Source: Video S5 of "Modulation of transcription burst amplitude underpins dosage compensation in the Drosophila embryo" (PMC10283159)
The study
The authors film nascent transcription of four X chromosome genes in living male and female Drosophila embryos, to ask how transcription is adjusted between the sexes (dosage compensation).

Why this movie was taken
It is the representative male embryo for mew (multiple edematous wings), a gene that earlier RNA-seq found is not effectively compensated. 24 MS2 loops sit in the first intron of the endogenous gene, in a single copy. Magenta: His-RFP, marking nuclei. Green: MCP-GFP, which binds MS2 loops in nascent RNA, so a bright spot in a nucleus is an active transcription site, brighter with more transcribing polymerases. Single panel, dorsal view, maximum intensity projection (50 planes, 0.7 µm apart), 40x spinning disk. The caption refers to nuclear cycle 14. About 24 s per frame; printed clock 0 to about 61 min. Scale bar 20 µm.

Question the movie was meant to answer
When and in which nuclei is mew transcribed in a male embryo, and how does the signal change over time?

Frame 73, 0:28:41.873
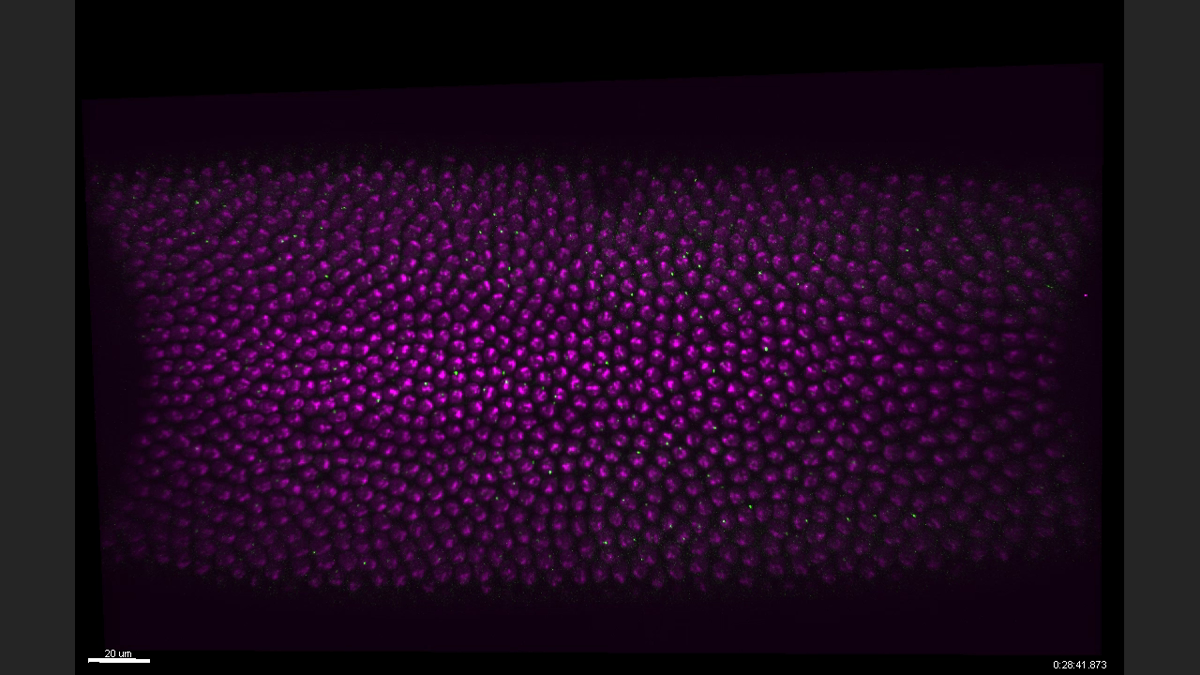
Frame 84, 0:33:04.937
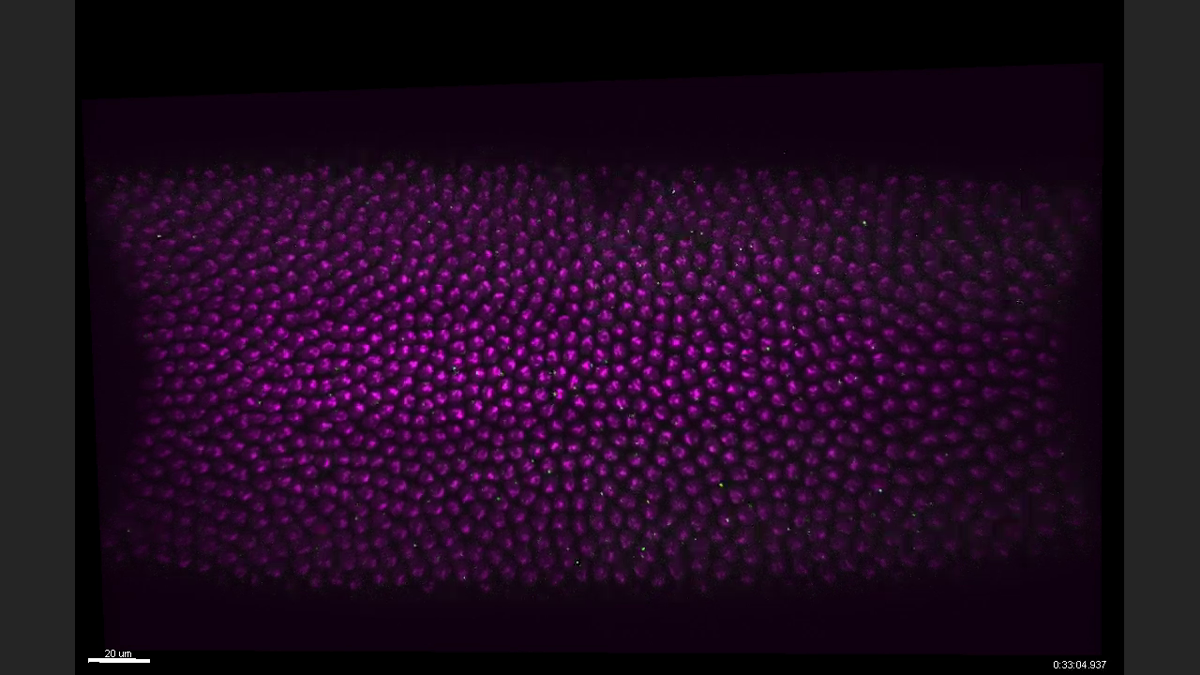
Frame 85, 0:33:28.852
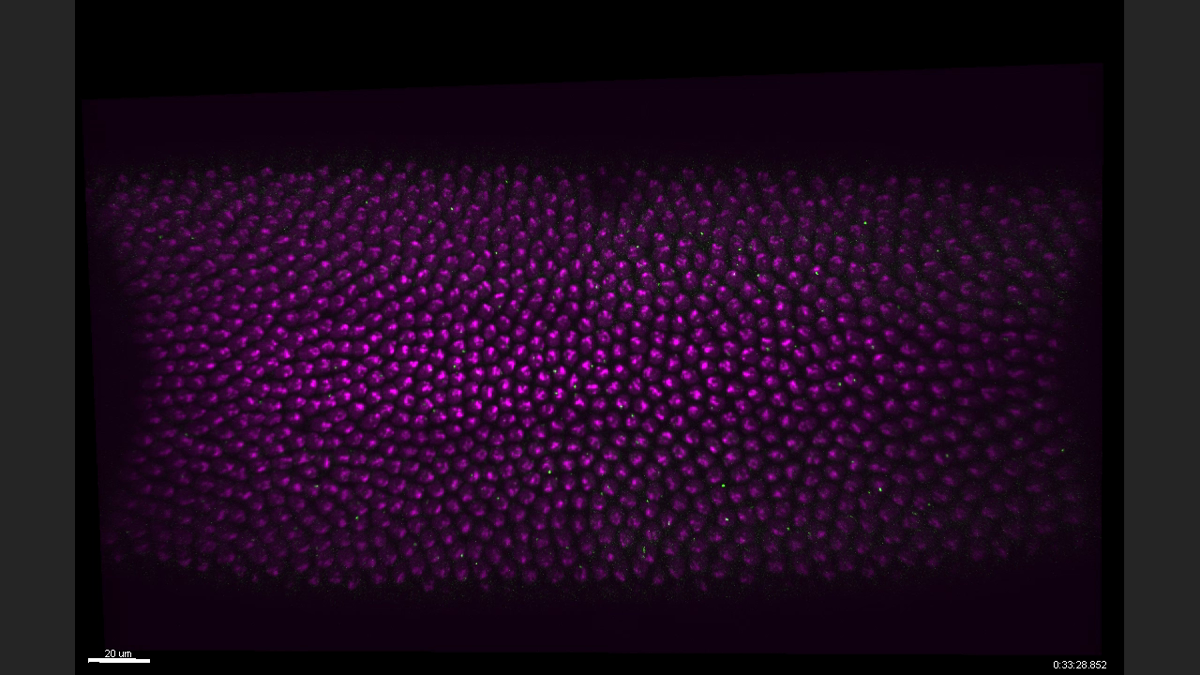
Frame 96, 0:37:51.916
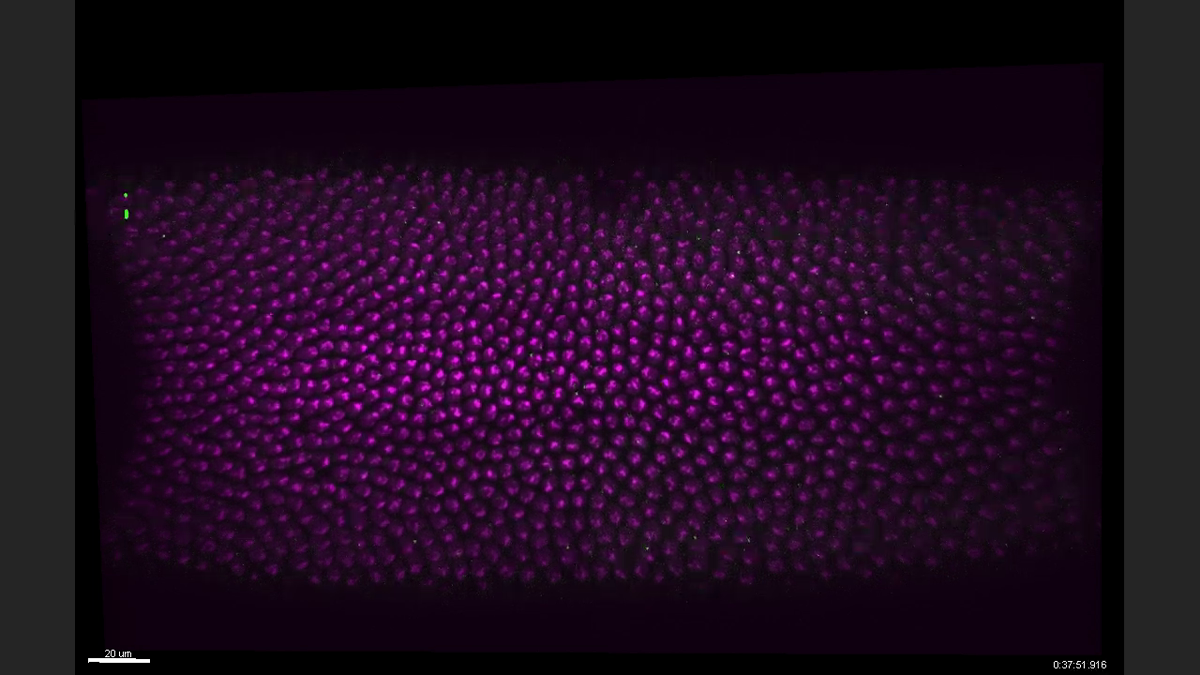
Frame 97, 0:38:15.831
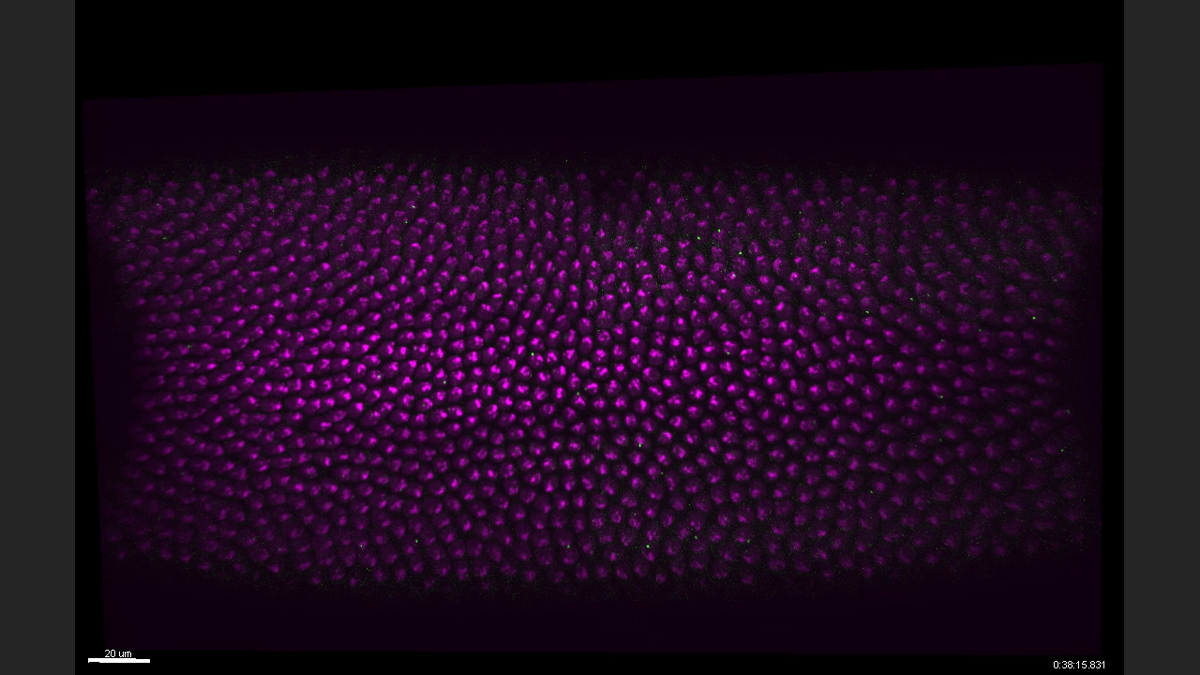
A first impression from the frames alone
The dorsal midline goes from full participation in the first bout to under-representation in the second. Frames: near frames 71-75 many clear spots lie among the midline nuclei. Around frames 121-133 spots gather on both flanks and are about half as frequent at the midline, although His-RFP is brightest there. A few midline spots remain late, so firing is less likely rather than forbidden. Inference: a dorsal cue that builds up during cycle 14, such as Dpp signalling, may lower initiation there, or the second bout may use an enhancer driven by a lateral activator. A gene known here only as a dosage test case would then gain dorsoventral patterning within about 20 minutes.

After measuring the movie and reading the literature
Late midline dip in one of two embryos
In one of two fly embryos the gene mew fired less often along the middle of the back than beside it during its second burst of activity, but the other embryo showed no such dip, so a general rule is unproven and the cause is untested.

The tests that would establish a rule could not be run: no 3D stacks, no Dpp or Dorsal perturbation, no DV landmark, and four of six mew embryos unpublished as movies. The one replicate available came out against the claim.

mew, an integrin gene, is transcribed in two bouts during cycle 14. The first reader saw midline nuclei join fully in the first bout and half as often in the second, and proposed a late dorsal cue.

The observation is there in this embryo, 1 of 2. In the first bout midline and flank nuclei fired alike (119 tracks/300 nuclei and 193/531). In the second the midline fired less (51/308 against 142/543). The midline/flank ratio went from 1.09 to 0.63, a change of 0.58 (0.34-0.94). It survives higher thresholds, different track lengths, scaling by local background and removal of a static trough. It does not survive everywhere: a low threshold hides it, and it is not significant in the middle field or on either side of the seam alone.

The image is uneven, with a green seam, a dark midline band and a 12-frame compression cycle. Late midline tracks are slightly dimmer than flank tracks. Background scaling argues against tile brightness as the cause, but depth and stack clipping cannot be corrected in a projection.

The other mew embryo, mmc6, shows no late midline depletion: 1.32 (0.98-1.71) in frames 130-153, compared with 0.71 (0.45-1.00) in frames 128-150 here. An earlier strong midline bias in mmc6 is probably the tail of its first bout, so I do not claim a reversal. Its second bout has barely begun when filming ends, which limits the test. Sex or stage may also differ: counting files, mmc7 should be Video S6, the female. That is inference.

What is seen is one embryo's late midline deficit. Cause and mechanism are untested. Embryo-to-embryo variation in a sparse bout is my best guess, not a measurement.

The source paper, the nearest I opened, reports two peaks and plots mew across 25 dorsoventral bins, integrated over time; the middle is nearly flat and the cartoon draws the midline strongest. Nothing I viewed splits position by bout. BMP signalling does sharpen to the midline over 20-30 min, and many genes fall under ectopic Dpp, but I found no text placing mew among them. Splitting the authors' six 3D embryos by bout would settle whether it repeats.

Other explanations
1) Real late dorsal repression or lateral activation of mew, such as Dpp (about 12%). For: robust within one embryo; BMP activity refines to a narrow dorsal midline peak 20-30 min after a broad start; female total expression in Fig. 5C looks slightly higher in the flank bins than in the middle (by eye). Against: absent in mmc6; no perturbation or DV marker; in PMC4933369 the main text contained no passage naming mew (its gene table was not readable here).
2) Sex- or stage-specific form of 1 (about 8%). File order suggests mmc7 is Video S6, female, and mmc6 Video S5, male; the paper finds the second peak clearest in females. Against: one embryo each, sex not printed.
3) Imaging artefact as main cause (about 20%). For: background seam near x=587 and dark midline band; 12-frame codec sawtooth; late midline tracks dimmer, 35.8 against 39.3, equal in bout 1; midline nuclei vanish in frames 14-18, so the stack may clip the top of the embryo. Against: tiles persist through both bouts; background scaling strengthens the effect; injected bright spots recovered in both zones, although they were added after compression and do not test depth or codec loss.

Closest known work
PMC10283159 (source, opened): same gene and two peaks, with DV binning; not split by bout, no midline depletion claimed. This is the nearest. Left as new: one embryo's bout-by-position difference.
PMC11381920 (opened, passages): live BMP signal narrows to a midline peak and pnr transcription is followed; fits the timing of a dorsal cue, but my search terms returned no passage on mew.
PMC4933369 (opened, passages): 331 genes change with ectopic Dpp signalling at 3-3.5 h, 222 downregulated; mew was not found in the text, and S1 Dataset was not checked.
PMC7527239 (search opening only): BMP controls burst frequency; activation, not repression.
PMC3245246 (search opening only): dorsal repression of ind; known kind of mechanism, other gene.

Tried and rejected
Flank crowding as cause: dividing by nuclear counts leaves the deficit. Tile brightness as cause: scaling spots by local background strengthens it. Static trough as cause: removing y 415-465 leaves it. Seam as cause: deficit in the same direction on both sides, though neither side is significant alone (all). Background masking: injection recall 1.0 in both zones.
Withdrawn from my first draft: that mmc6 shows the opposite bias in its second bout; much of that came from frames 118-130, and afterwards the interval includes 1.
Needed and not possible here: 3D depth correction; the other four mew embryos; a DV landmark; Dpp or Dorsal perturbation; staged mew in situ; independent stage matching of mmc6, whose saturated red channel gave no mitosis time.

